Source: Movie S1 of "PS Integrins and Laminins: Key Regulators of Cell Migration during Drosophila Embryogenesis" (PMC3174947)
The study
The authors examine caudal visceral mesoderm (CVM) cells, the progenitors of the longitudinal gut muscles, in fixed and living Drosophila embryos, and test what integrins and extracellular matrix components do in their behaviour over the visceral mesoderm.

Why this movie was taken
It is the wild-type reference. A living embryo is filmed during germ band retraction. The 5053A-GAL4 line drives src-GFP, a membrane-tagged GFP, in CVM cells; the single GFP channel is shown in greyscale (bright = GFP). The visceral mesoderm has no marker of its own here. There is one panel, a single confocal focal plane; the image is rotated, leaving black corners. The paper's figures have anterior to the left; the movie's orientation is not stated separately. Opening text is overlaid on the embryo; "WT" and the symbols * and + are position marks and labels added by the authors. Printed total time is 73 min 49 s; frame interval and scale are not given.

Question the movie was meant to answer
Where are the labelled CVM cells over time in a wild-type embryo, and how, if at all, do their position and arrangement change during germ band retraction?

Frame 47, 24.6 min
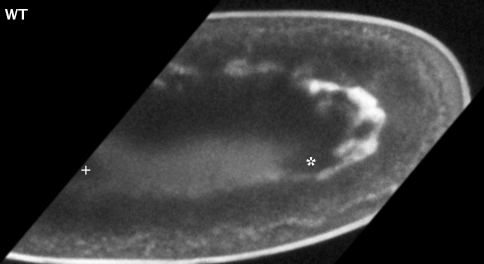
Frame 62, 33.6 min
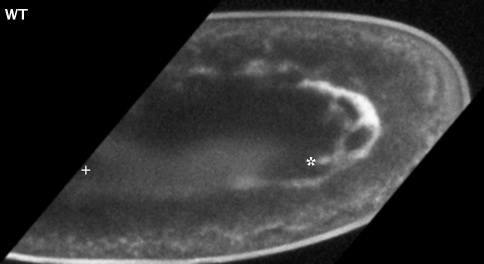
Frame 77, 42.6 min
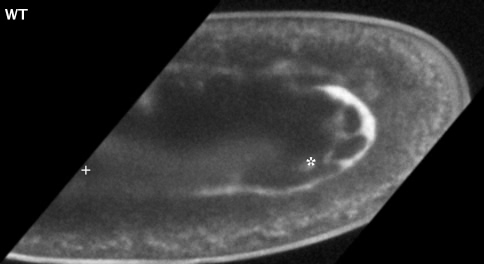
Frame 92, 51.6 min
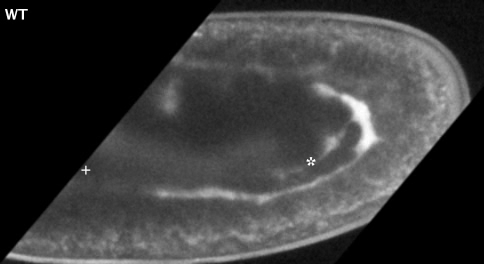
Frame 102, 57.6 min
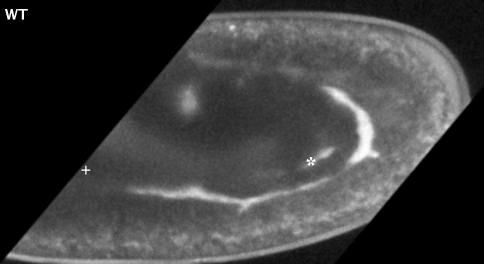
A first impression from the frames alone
The packed arc splits into two files by opening, enlarging and merging cell-sized holes. Seen: one dark gap opens in the arc by about 18.6 min and grows into a loop with slender membrane walls. A second gap opens dorsal to it (about 29-39 min). The cross-link between them thins and breaks (about 46-50 min), leaving an inner strand parallel to the outer file. Known: CVM cells end up along two margins of the trunk visceral mesoderm. Inference: the cohort may split like a net whose meshes grow and fuse, with links under tension, instead of as two pre-sorted streams. The round dark holes could also be unlabelled cells, such as visceral mesoderm or endoderm, that the CVM cells surround.

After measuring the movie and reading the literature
Gaps between gut-muscle cell rows, cause untested
In one fly embryo, two dark gaps separated by a bright link formed between an outer row and an inner strand of gut-muscle precursor cells, and the link was then lost, but a single optical slice cannot tell whether one group tore apart or two rows already present lost contact.

Not testable here: tension in the links, what fills the holes, and rows outside the focal plane. The movie is one plane and one colour.

Precursors of the longitudinal gut muscles travel from the rear of the fly embryo along both edges of the visceral mesoderm. The first reader proposed that one packed group divides into two files like a net whose holes grow and fuse.

The pictures bear out part of this, in one embryo with two holes and one link. One hole is traceable from a dim dimple in the first image and enlarges from about 35 to 245 pixels between frames 34 and 62, with dips. A second dark area becomes enclosed nearer the top of the arc. The link between them loses contrast and is at background by frame 84, leaving an inner strand beside the outer file. The reader's minutes are wrong because the film opens with a still image until frame 30.

Three details do not fit net-like tearing. The second hole, one of two, does not open in the packed cells: it begins as a bay facing the dark interior and is closed by an inner strand already there as a blurred patch. The inner wall of the first hole fades and returns. The inner strand does not persist as a second file in view; its node moves anteriorly and fades, partly beside the authors' asterisk.

Other results go against explaining everything by focus. The link is lost while the inner node stays bright, and yolk glow is steady by then. Real loss of contact is therefore plausible, but a link moving out of plane by itself is not excluded. The first hole is also about as dark as the interior, which does not favour visceral mesoderm inside it.

A second wild-type embryo shows one loop at the same bend, in a title still only; its dynamics are untestable. The mutant movie is not comparable.

The source paper draws two rows from stage 10 and shows cells on both margins around the bend at stage 12, with a small inner strand. One stage-13 wild-type embryo still has a thin cross-link and a small ring. The passages read do not discuss these. A later paper describes dorsal and ventral tracks.

The best reading is that two rows already present, bridged in places, enclose unlabelled space as they round the bend. Only the time course in one embryo is new, and one relevant paper could not be read.

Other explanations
1. Net-like splitting: one packed cohort divides by opening and fusing holes under tension (about 18%). For: hole 1 enlarges, and the link thins over about 16 frames and is lost while the inner node stays bright. Against: 1 of 2 holes is a bay being closed; a wall reappears; rows precede this stage in the paper's scheme; links and a ring remain at stage 13 in one embryo. Tension: no test possible.
2. CVM cells wrapping single unlabelled visceral mesoderm or endoderm cells (about 10%; overlaps the best explanation). For: rounded outlines. Against: area changes severalfold; floor brightness resembles the dark interior, though the autofluorescence of these cells is unknown.
3. Off-track CVM cells leaving the track and dying (about 5%). For: later work describes such elimination, and the inner node does fade. Against: no fragmentation seen; the node first moves anteriorly.
4. Pure imaging artefact (about 2%). A brightness step of about 8% at f46-48 and focus changes exist, but hole contrast is far above noise and the structures move continuously.

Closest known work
Nearest: PMC3174947 (opened; source): same cells and movie; two rows from stage 10 and, without comment, links and a ring in fixed embryos. Left as new: only the time course of two gaps and one lost link in one embryo.
PMC10508689 (opened by keyword): clusters stream as loose collectives on precise tracks at dorsal and ventral TVM margins; its own focus is later dorsoventral spreading with filopodial contacts.
PMC11165717 (opened by keyword): CVM moves along posterior midgut, then TVM, from stage 10; off-track cells are eliminated; no net-like splitting in passages read.
PMC3265058 (Kadam 2012): attempted, not openly readable, so it may hold relevant live data. Sun 2020 and Macabenta 2022 are cited but were not found. PMC3548841 (abstract only): zebrafish neural crest sheet-to-stream change, a loose analogy.

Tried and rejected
The automatic hole finder also reports depressions of 10-37 levels in unlabelled tissue and along the image edge, so it lacks specificity; holes were accepted only where followed by eye with a bright rim. In zoomed S2 and S3 frames it returns many large regions, so no count is claimed there. Backward tracking of the inner node before about f75 jumps to the outer arc and was discarded. A first measurement of inner strand brightness picked up the outer file and was discarded. Focus change as the sole cause of link loss was weakened by the bright inner node and steady yolk glow. Saturation is limited to a few pixels.

